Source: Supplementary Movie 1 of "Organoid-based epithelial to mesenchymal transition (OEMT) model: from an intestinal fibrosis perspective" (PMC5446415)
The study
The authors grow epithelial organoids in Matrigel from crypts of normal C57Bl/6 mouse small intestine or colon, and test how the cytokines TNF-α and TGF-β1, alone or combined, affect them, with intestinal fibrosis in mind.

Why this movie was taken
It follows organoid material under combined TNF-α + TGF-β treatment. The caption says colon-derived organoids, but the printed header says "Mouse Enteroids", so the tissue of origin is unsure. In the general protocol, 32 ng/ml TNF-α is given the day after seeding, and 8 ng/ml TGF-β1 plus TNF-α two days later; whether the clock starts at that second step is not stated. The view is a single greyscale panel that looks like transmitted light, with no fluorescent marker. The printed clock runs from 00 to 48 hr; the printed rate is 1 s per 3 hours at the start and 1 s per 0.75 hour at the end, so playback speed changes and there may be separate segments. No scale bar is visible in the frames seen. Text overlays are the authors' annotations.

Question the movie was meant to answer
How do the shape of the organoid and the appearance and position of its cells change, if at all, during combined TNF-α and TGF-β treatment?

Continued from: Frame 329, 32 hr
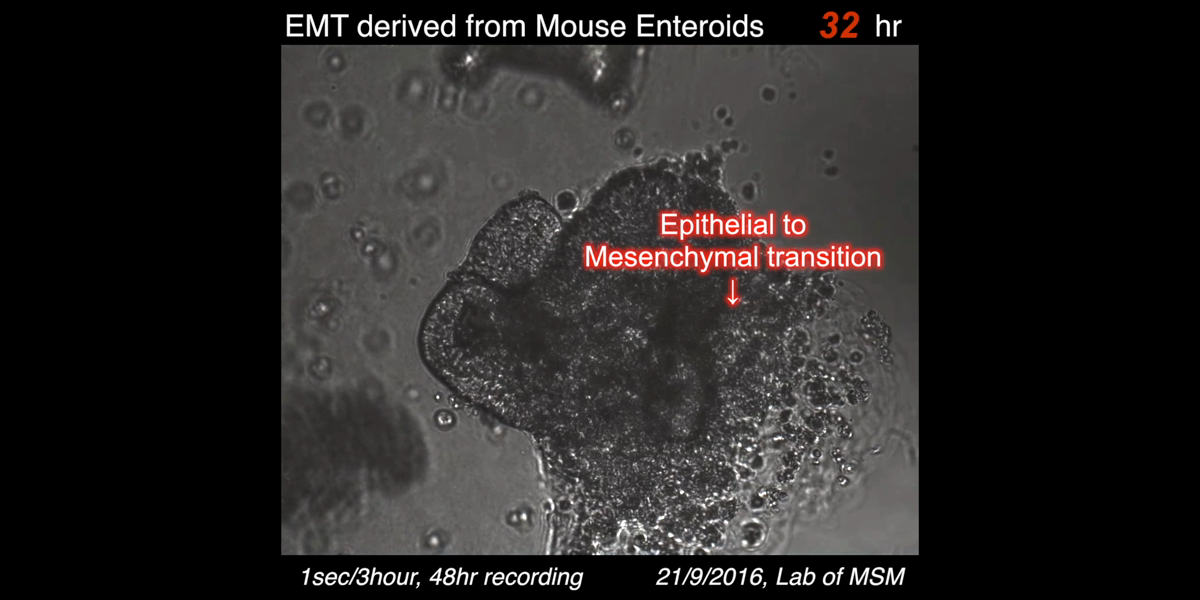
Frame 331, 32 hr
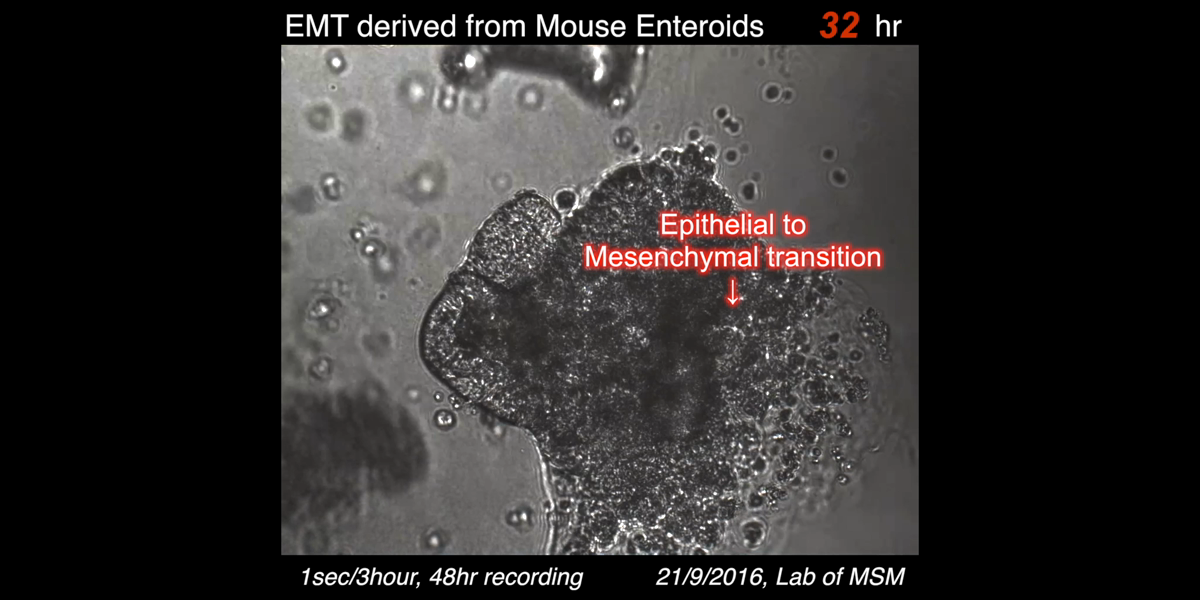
The organoid keeps its two-sided organisation, with little resolvable movement while the clock stays at 32 hr. The expelled clusters beyond the wound hold their positions, and the connected granular front behind them makes no clear advance, so the outward spread seen over the previous hours is gradual, unlike the original eruption. The opposite lobes keep their smooth border and dividing crease, indicating that epithelial cohesion persists there.

The upper lobe's ragged tip is the one possible change: its rounded cells form a more distinct, slightly more protruding cluster. Weakened adhesion and cell extrusion could continue there, perhaps through TNF-α-driven death, but a focus and illumination shift also alters nearby debris and makes the whole tissue look more granular. For the same reason, the fading of the pale oval inside the lower body is not evidence that a lumen closed. The cells at the tip are rounded rather than elongated, so this adds no support for EMT.

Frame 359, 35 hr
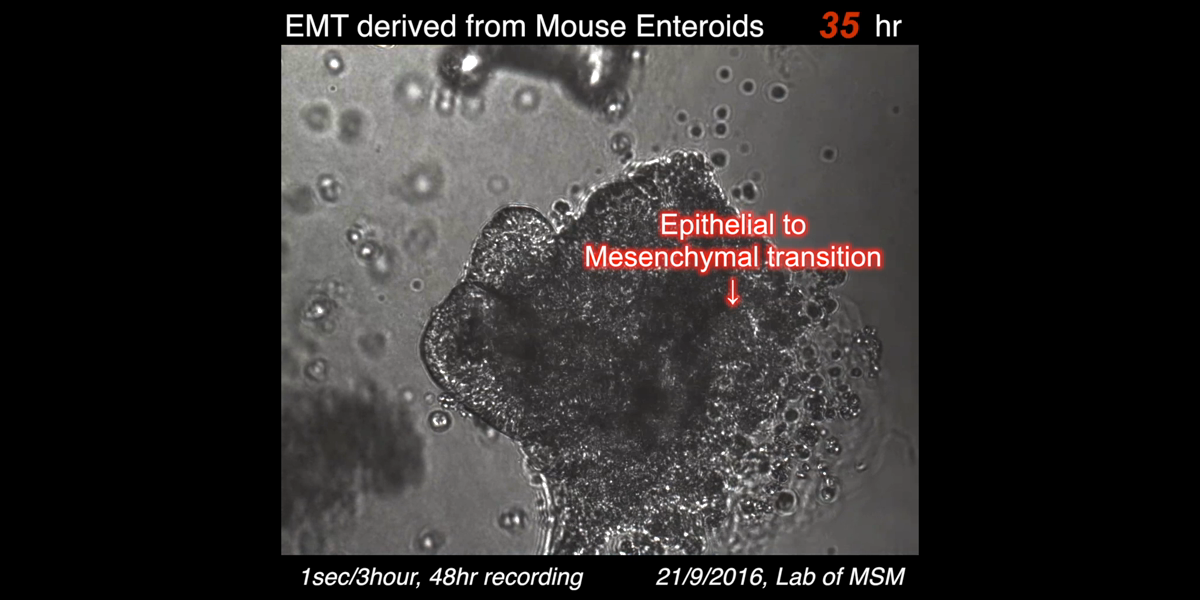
The organoid keeps its split behaviour: its intact side contracts while its torn side loosens cell by cell. The shoulder lobe draws in toward the body and becomes a smaller, rounder dome, and the notch beside it deepens. Actomyosin tension along a still-cohesive epithelium would explain this, although cell loss or tilting could also shrink its outline. The large sphere in the adjoining cleft gives way by about 34 hr to several small bodies, consistent with apoptotic fragmentation or a collapsing bleb.

At the wound, granular tissue gains a little more of the gap, while the scattered cells beyond it, still round, move together by about one cell width toward the lower lobe and slightly inward. That shared motion fits carriage on gel that the tissue is deforming. The large body beside the lower lobe shifts along the front, and a second body appears against it. More round bodies surround the upper tip, probably shed cells, though some may have drifted into focus. Weakened junctions with TNF-α-driven death fit this pattern; partial EMT remains possible, but no elongated cell visibly crawls out.

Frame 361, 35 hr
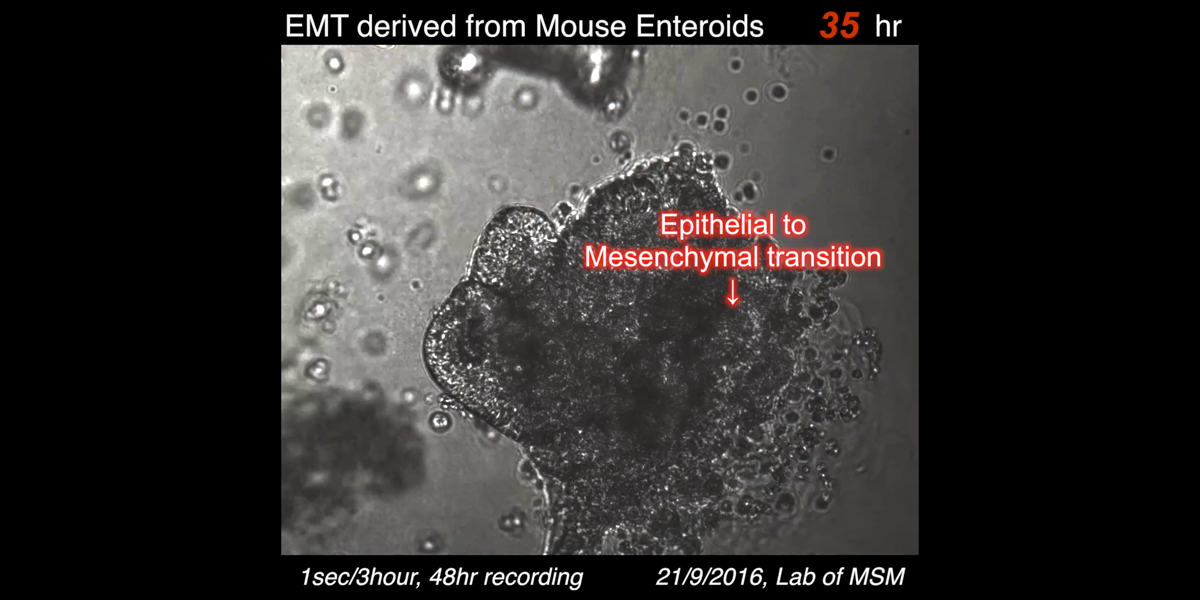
The organoid keeps its divided state with little resolvable change while the clock stays at 35 hr. The shoulder lobe and its neighbour hold their smooth borders and dividing notch, so their cells still cohere, and the contraction seen earlier is slow on this timescale.

The clearest motion is among the rounded bodies beyond the upper tip. Several change position relative to one another while debris elsewhere in the gel stays put, so they are probably loose dead or dying cells in softened gel or fluid; their round shape gives no sign of mesenchymal crawling. A round body now stands out at the tip itself, and another beside the lower lobe's concave border, consistent with continued extrusion or blebbing.

At the wound, the connected tissue's margin looks sharper against the scattered cells but does not clearly advance. Faint radial striations in the upper lobe suggest columnar cells persist behind its ragged edge. A focus and illumination shift could cause both, so neither supports resealing or EMT.

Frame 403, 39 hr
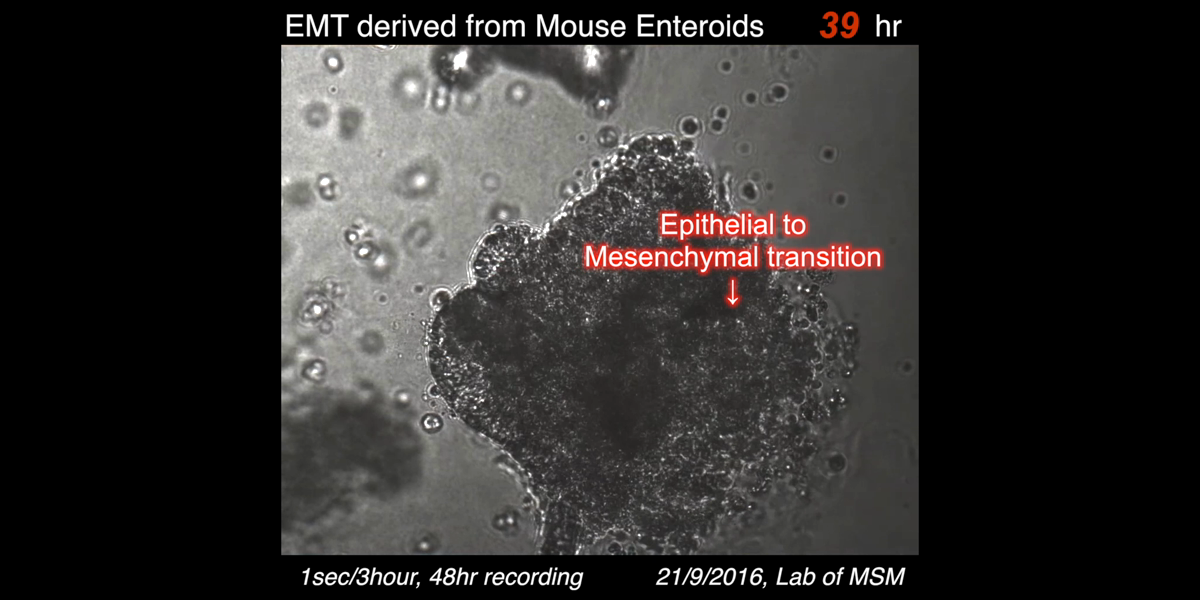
The organoid's shoulder lobe keeps shrinking into the body, but its epithelium still holds together. Its outline and that of its neighbour stay largely continuous to 39 hr, and the notch between them remains clear. Actomyosin contraction of a cohesive wall would fit. The first change here is local: near 39 hr a single round body swells out beside the notch, and a few smaller ones dot the neighbour's border, consistent with cell extrusion or blebbing, plausibly TNF-α-driven. The upper tip extends a little as a blunt cluster of rounded cells, still attached to the lobe.

At the wound, the granular mass fills more of the space among the scattered cells, while the outer cells and the wispy material around them move inward together by one to two cell widths, beyond the field's drift. The tissue is therefore probably hauling on adherent cells or matrix through actomyosin and integrins, not just spreading outward. Cohesive contraction persists while surface cells loosen; no elongated cell visibly crawls away, so EMT remains unproven.

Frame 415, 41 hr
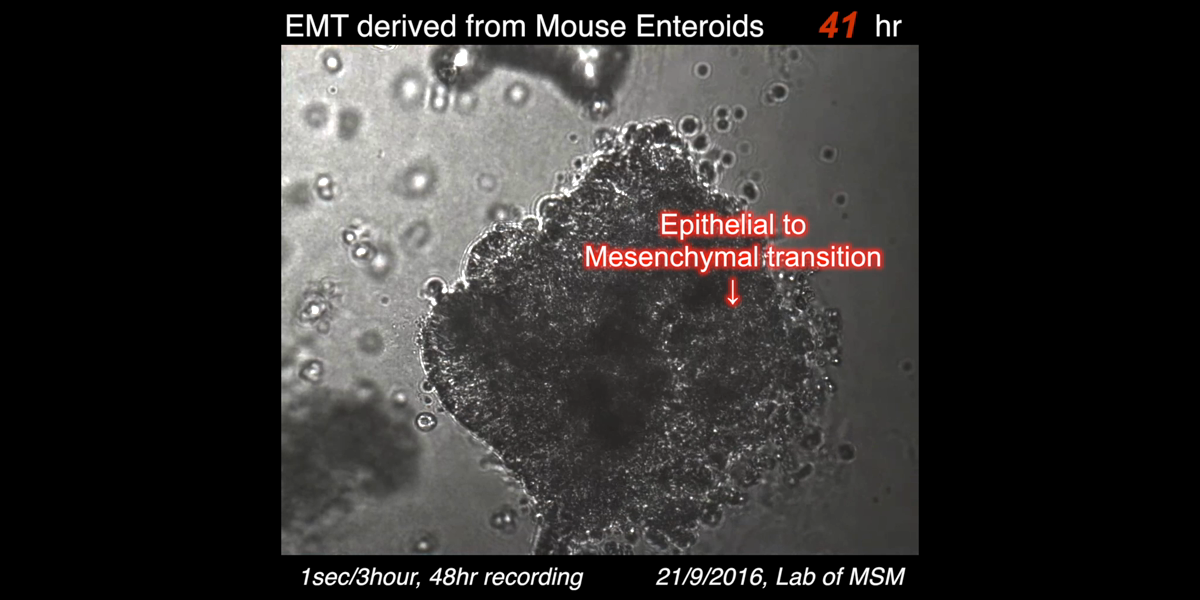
The epithelium now sheds or blebs along much of its upper flank while remaining one attached mass. In the notch between the shoulder and upper lobes, a rounded body swells out from about 40 hr and gains smaller neighbours. Such steady growth fits a dying cell being extruded or a membrane bleb, with TNF-α a plausible trigger. The upper tip pushes outward as its rounded cells become more distinct, and more loose spheres gather on its wound-facing side.

The shoulder lobe stops shrinking and flattens slightly against the body, with a largely continuous outer rim. Radial striations in the upper lobe, around a short bright line that may be a slit-like lumen, suggest columnar cells persist there.

At the wound, the outer cluster draws farther inward while the opposite margin bulges slightly outward, so contraction is probably redistributing tissue. The lower border becomes distinctly beaded. These cells remain rounded, which favours shedding over visible EMT.

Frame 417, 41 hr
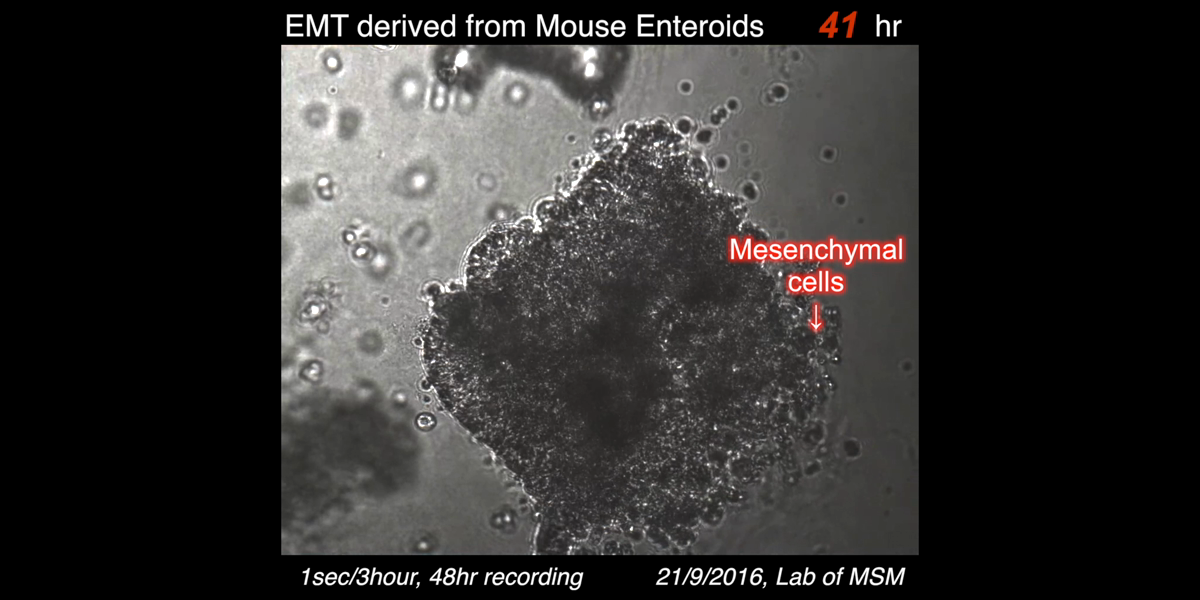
The organoid holds its shape while loose cells beside its upper tip rearrange, and the authors now label the cells beyond the wound "mesenchymal". Those cells are still rounded and clustered against a granular, connected front. Many occupy the region where the rupture left expelled material, so at least some are probably dead or dying cells. Spindle shape, protrusions or crawling would support mesenchymal identity better, and none is clear here; vimentin or lineage labelling would be needed.

Near the tip, several spheres regroup into a short row and one farther out shifts toward the tissue, while distant gel debris stays put. This happens within one image step of about 12 minutes. Such quick jostling of round, detached bodies fits passive movement in softened gel or fluid better than crawling. One tip-side body becomes darker and oval, perhaps by condensing or tilting. With the previous label gone, the upper lobe's wound-facing margin proves beaded but continuous, so loosening has not broken up the tissue there.

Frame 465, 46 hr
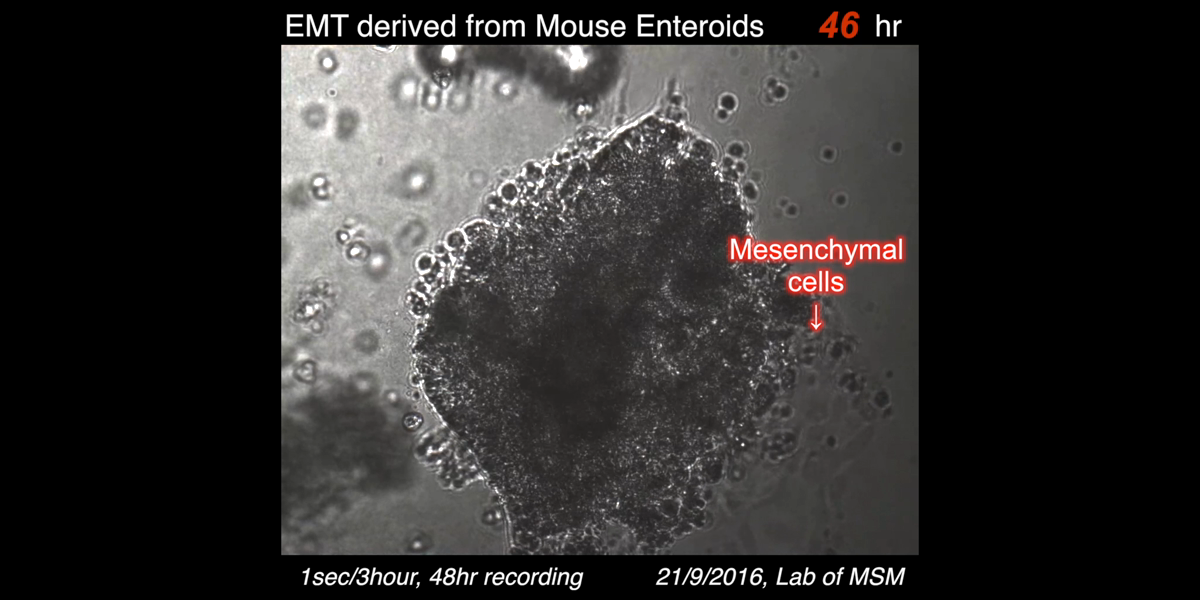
The organoid now loosens around much more of its edge. In the notch beside the shoulder lobe, one rounded body becomes a stacked pair by about 44 hr, then a cluster strung along the flank by 46 hr. Similar clusters grow at the side corner and concave lower border from about 42-43 hr. The shoulder lobe sinks into the body and loses its continuous rim, so its order has now largely broken down. Cell extrusion and blebbing, plausibly TNF-α-driven, fit these round shapes.

The upper tip instead sharpens from a blunt cluster into a taut edge. Faint straight lines beyond it could be strained gel or thin processes, and suggest traction.

At the wound, the dense margin draws back while several cells end up farther out. From about 42 hr, the wispy material that has surrounded these cells since the rupture spreads with them into a wider, streaked sheet beside the lower lobe, with a straight outer edge that looks taut. Mucus or Matrigel carrying the cells is therefore the simpler reading. Flattened, spreading cells, perhaps TGF-β1-induced, may lie within it, but none has a clear outline, so EMT remains unproven.

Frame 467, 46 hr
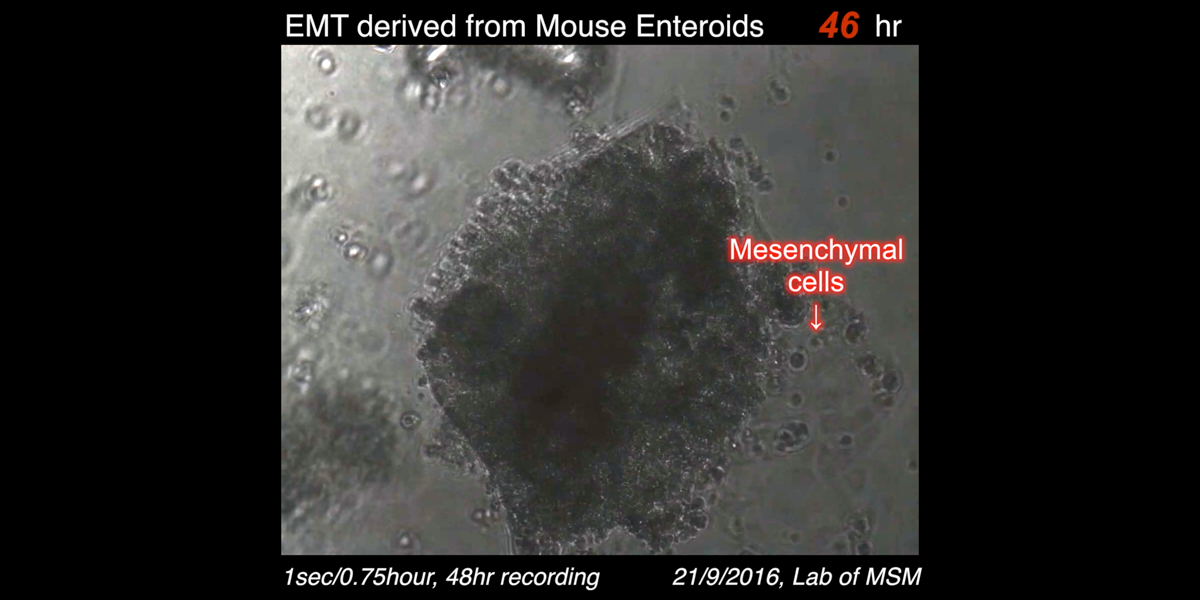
The epithelium's edge looks reorganised while the clock still reads 46 hr, but much of the change is probably optical: at the switch to a different playback rate, fine detail drops at once in both the tissue and the gel debris. Along the upper flank, the separate spheres give way to a crowded row of small bodies, many elongated at right angles to the edge. They could be the same rounded cells at another focal plane, deflated or fragmented dying cells, or columnar cells exposed as the covering loosens.

At the upper tip, the dense tissue has drawn slightly inside a band of fine parallel strands. These are probably tensed matrix or stretched cell processes, consistent with actomyosin traction.

Beyond the wound, the cells and clusters shift outward together by more than one cell width while distant debris stays nearly fixed. The step is several times larger than usual between images, so a pause in recording is possible. Their similar shifts favour carriage together on a moving gel or sheet over independent crawling. They remain mostly round, so the "mesenchymal" label is still unproven, and the streaked sheet is no clearer.

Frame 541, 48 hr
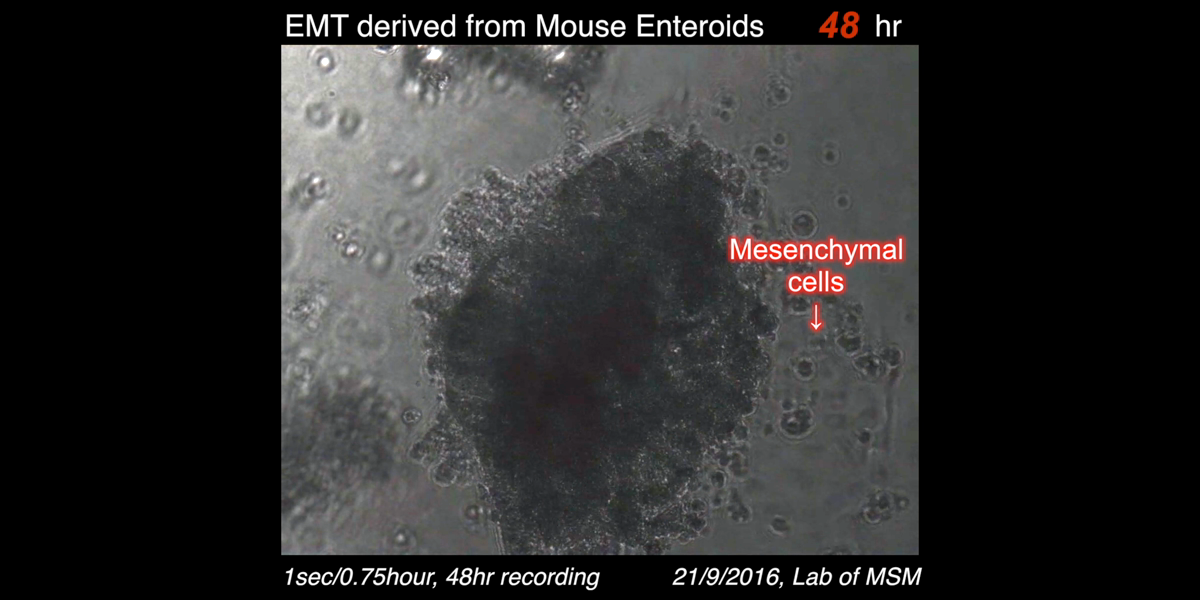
The organoid ends this interval with a compact core inside a disintegrating outer layer. Along the upper flank, the crowded row of cells or fragments gradually widens into a granular fringe, and by about 47 hr a notch divides it into separate clumps while the dense tissue behind draws inward. Failing cell-cell adhesion with continued core contraction would do this. The loss of distinct cell outlines favours dying, fragmenting cells over an exposed columnar layer, with TNF-α a plausible trigger. Similar clumps grow on the concave lower border, and round bodies separate from the lower lobe.

The upper tip loses its taut corner and becomes blunter, suggesting its attachment to the strands beyond has slackened or slipped.

Beyond the wound, cells nearest the label slip slightly toward the lower lobe while those farther down drift outward and up. Neighbours move alike and direction changes smoothly across the area, so a deforming gel or fluid still explains this better than separate crawling. More spheres appear and one cluster rounds up, though focus may reveal some. They remain round, without visible protrusions, so partial EMT remains possible but needs markers and untreated controls.

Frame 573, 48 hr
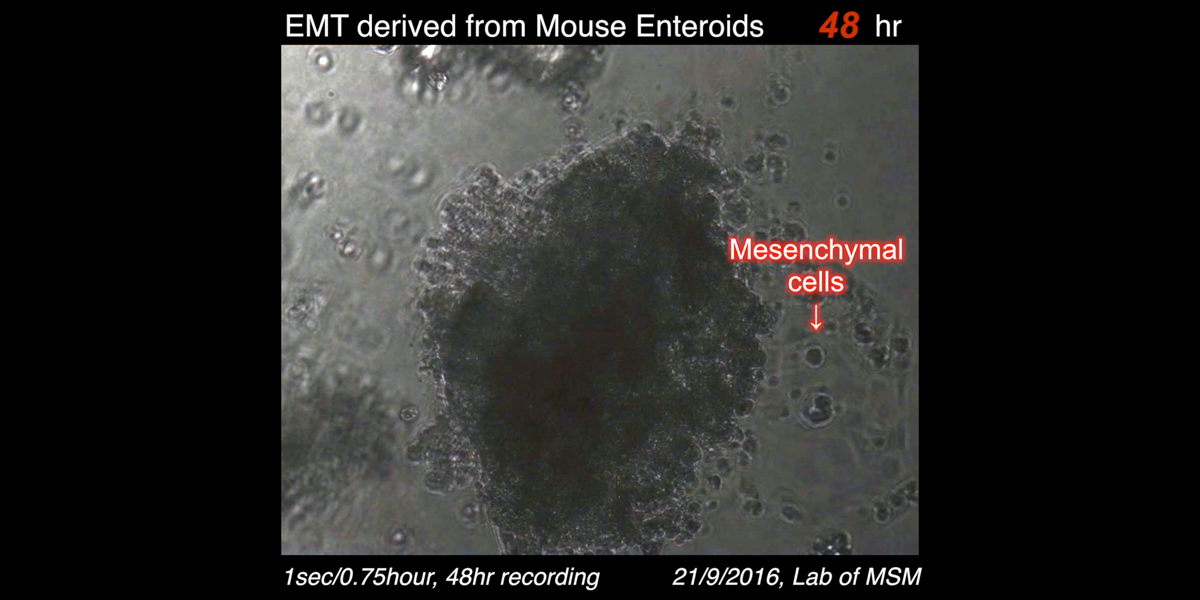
The organoid's upper tip loses its last smooth edge while the dense core stays connected. Small rounded bodies and ragged clumps emerge at the tip, and the parallel strands beyond it gradually settle against the flank. This supports lost attachment or tension there, with extrusion or fragmentation of dying cells, plausibly TNF-α-driven. The clump on the concave lower border also swells into a broader granular mass, so the outer layer keeps loosening.

Beyond the wound, the cells opposite the lower side of the organoid drift outward and upward together, with the faint streaks among them, while those nearer the upper tip shift slightly inward and distant debris stays put. Local gel deformation or flow, possibly driven by tissue traction, explains this better than independent crawling. One lower cluster also opens into a row of rounded cells, which could be loosening or migration. Without clear protrusions or spindle shapes, their mesenchymal identity remains unproven.

